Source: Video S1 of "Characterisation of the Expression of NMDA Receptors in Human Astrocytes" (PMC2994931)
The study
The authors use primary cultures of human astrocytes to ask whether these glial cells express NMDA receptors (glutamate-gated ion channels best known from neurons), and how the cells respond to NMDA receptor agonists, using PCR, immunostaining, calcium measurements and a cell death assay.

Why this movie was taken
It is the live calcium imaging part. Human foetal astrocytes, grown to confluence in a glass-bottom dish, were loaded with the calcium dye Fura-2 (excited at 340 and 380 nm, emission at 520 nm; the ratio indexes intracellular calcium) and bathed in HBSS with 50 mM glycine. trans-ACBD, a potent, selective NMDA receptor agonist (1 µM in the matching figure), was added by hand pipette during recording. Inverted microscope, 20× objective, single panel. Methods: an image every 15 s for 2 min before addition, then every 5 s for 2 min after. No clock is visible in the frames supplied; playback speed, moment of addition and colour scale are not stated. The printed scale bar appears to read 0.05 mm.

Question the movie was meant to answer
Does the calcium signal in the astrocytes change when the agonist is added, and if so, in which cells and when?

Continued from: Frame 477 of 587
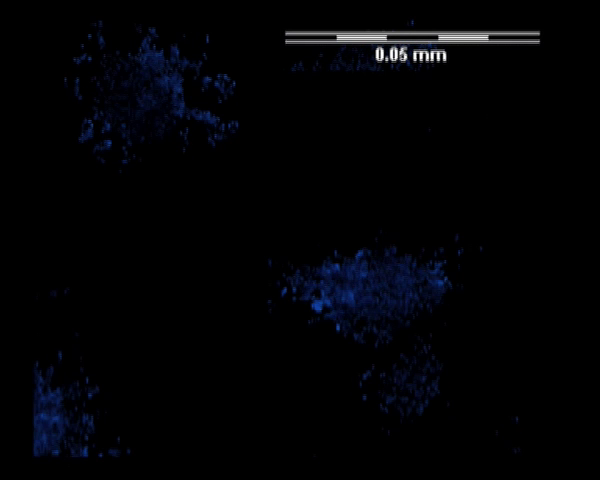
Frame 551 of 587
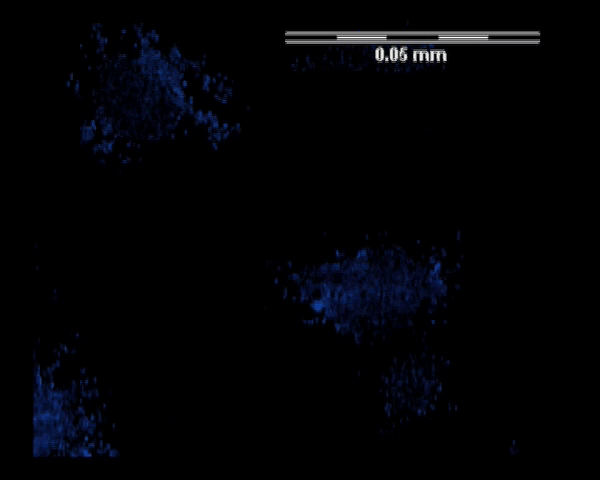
Most astrocytes have settled at resting calcium, but the edge cell is starting a slow rise. Its Fura-2 signal strengthens a little in each of the last five of six new measurements, to about 40% above where the interval began, and ends stronger than at any earlier time. The others do not brighten with it, so the field as a whole has not changed. A small leak of ER calcium or slightly greater entry could do this, and the cell is cut by the field edge, so its main body is unseen.

The patchier cell keeps its weak middle and stronger outer strands, the rounded cell flickers around its low level without a trend, and the broad cell holds near baseline. This calm outlasts the gap between the shared transient and the large rises, so repeated oscillations in the earlier responders look less likely. If trans-ACBD is still in the dish, desensitised NMDA receptors or efficient removal could hide any remaining entry there. Two cells made large, sustained rises while the broad cell beside one of them rose only briefly, which fits uneven receptor expression. Without the addition time or an antagonist, spontaneous activity is not excluded.

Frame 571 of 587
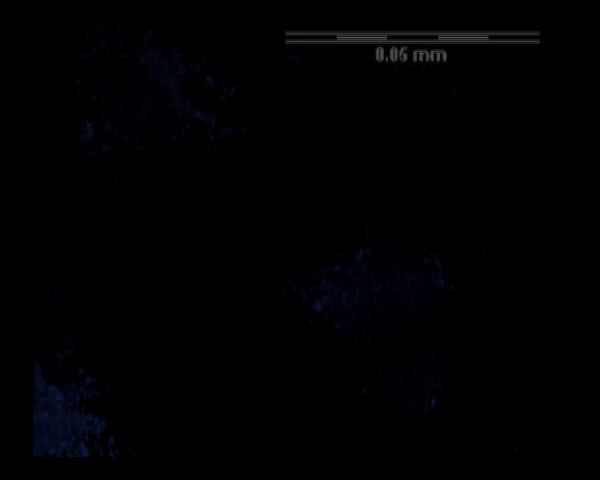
The edge astrocyte ends the recording with a clear calcium rise of its own, while the others stay near rest. In the single new measurement of this interval its Fura-2 signal jumps by about 60% even though the picture has begun to fade, and its outer parts roughly double and fill in. The patchier and broad cells dim with the printed scale bar and the rounded cell barely changes, so the general dimming is a video fade rather than calcium loss. The jump follows this cell's slow build-up, which makes noise or a slight shift unlikely. ER release or delayed entry could cause it, and a signal arriving from unseen cells beyond the field is possible. No later measurement shows how large it becomes.

The movie therefore shows one brief shared transient, then large, reversible rises in two cells, and finally a late rise in a third that had stayed quiet. If trans-ACBD arrived before those rises, uneven NMDA receptor expression, probably with ER amplification, fits well. A new rise so late and in one cell also fits spontaneous activity, and without the addition time or an antagonist, mechanical signalling remains possible too.

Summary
Resting astrocytes keep cytosolic calcium low by balancing leak against ER and plasma membrane pumps. An agonist can raise it through NMDA receptor entry, and ER release can add to this; a review describes both routes in cultured astrocytes, whose receptors are also only weakly blocked by magnesium (PMC6358855). Times are movie frames, because seconds cannot be recovered; a new image appears about every 12.5 frames, some 45 in all.

The rounded cell began to rise alone from about frame 39, climbed to about 101 and turned patchy and ambiguous by 125. The broad and patchier cells strengthened slightly from about 114. At 139 the patchier, broad and rounded cells rose together, most strongly in the patchier cell, and calcium was mostly cleared by 164. After a quiet interval the rounded cell rose again from about 214–226 and the patchier cell from 239. The patchier cell stayed high until about 385, and the rounded cell, unreadable at about 276–301, declined from 351. Body and processes of the patchier cell recovered together, and both cells were near rest by about 451. The edge cell rose slowly from about 490 and clearly at 564, just as the video fade began.

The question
The movie answers this partly. Calcium clearly changes during the recording, but its link to trans-ACBD is not shown. The patchier cell responds most: briefly at 139–163, then with a large, sustained rise from 239 to about 401. The rounded cell joins both episodes, the broad cell shows only the brief rise, and the edge cell rises only at the very end. Frames 27, 145, 273, 401 and 564 show this best. Counted at 15 s per image from the first, the 2 min baseline would end just before the shared transient, and the cells begin to slip together at about that time, which hints at pipetting. The number of images does not fit the stated schedule, however. If images were evenly spaced in time, addition could be as late as about frame 290, after the second rise began. The rounded cell also rose before the shared event, and there is no vehicle or antagonist control. An agonist acting on unevenly sensitive cells fits, but spontaneous or pipetting-evoked signals remain possible.

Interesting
1. Neighbouring astrocytes respond very differently: the broad cell stays low beside the elevated rounded cell during the second episode, and the edge cell rises only after both responders have recovered. Receptor number, ER stores or weak coupling could explain this. I am confident of the difference, not its cause. Staining the imaged cells for GluN1, and repeating with an NMDA receptor antagonist or gap-junction blocker, would test it.

2. A brief shared transient, preceded by a slow build-up in the rounded and then the broad and patchier cells, comes before the sustained rises. The transient could be mechanical, agonist-driven or ER release spreading between cells, and the second phase could include entry from outside. I am fairly sure of the two phases but unsure of their sources. Vehicle addition, calcium-free medium and ER-store depletion would separate them.

3. The patchier cell's centre rises together with its strands at 239, goes almost blank at 251, then fills strongly at 264; the rounded cell's body blanks in a similar way at 276–301. Because the centre was already high, delayed nuclear calcium does not explain the blank, and failed or off-scale ratio pixels at high calcium seem most likely. My confidence is moderate. The raw 340 and 380 nm images would decide.

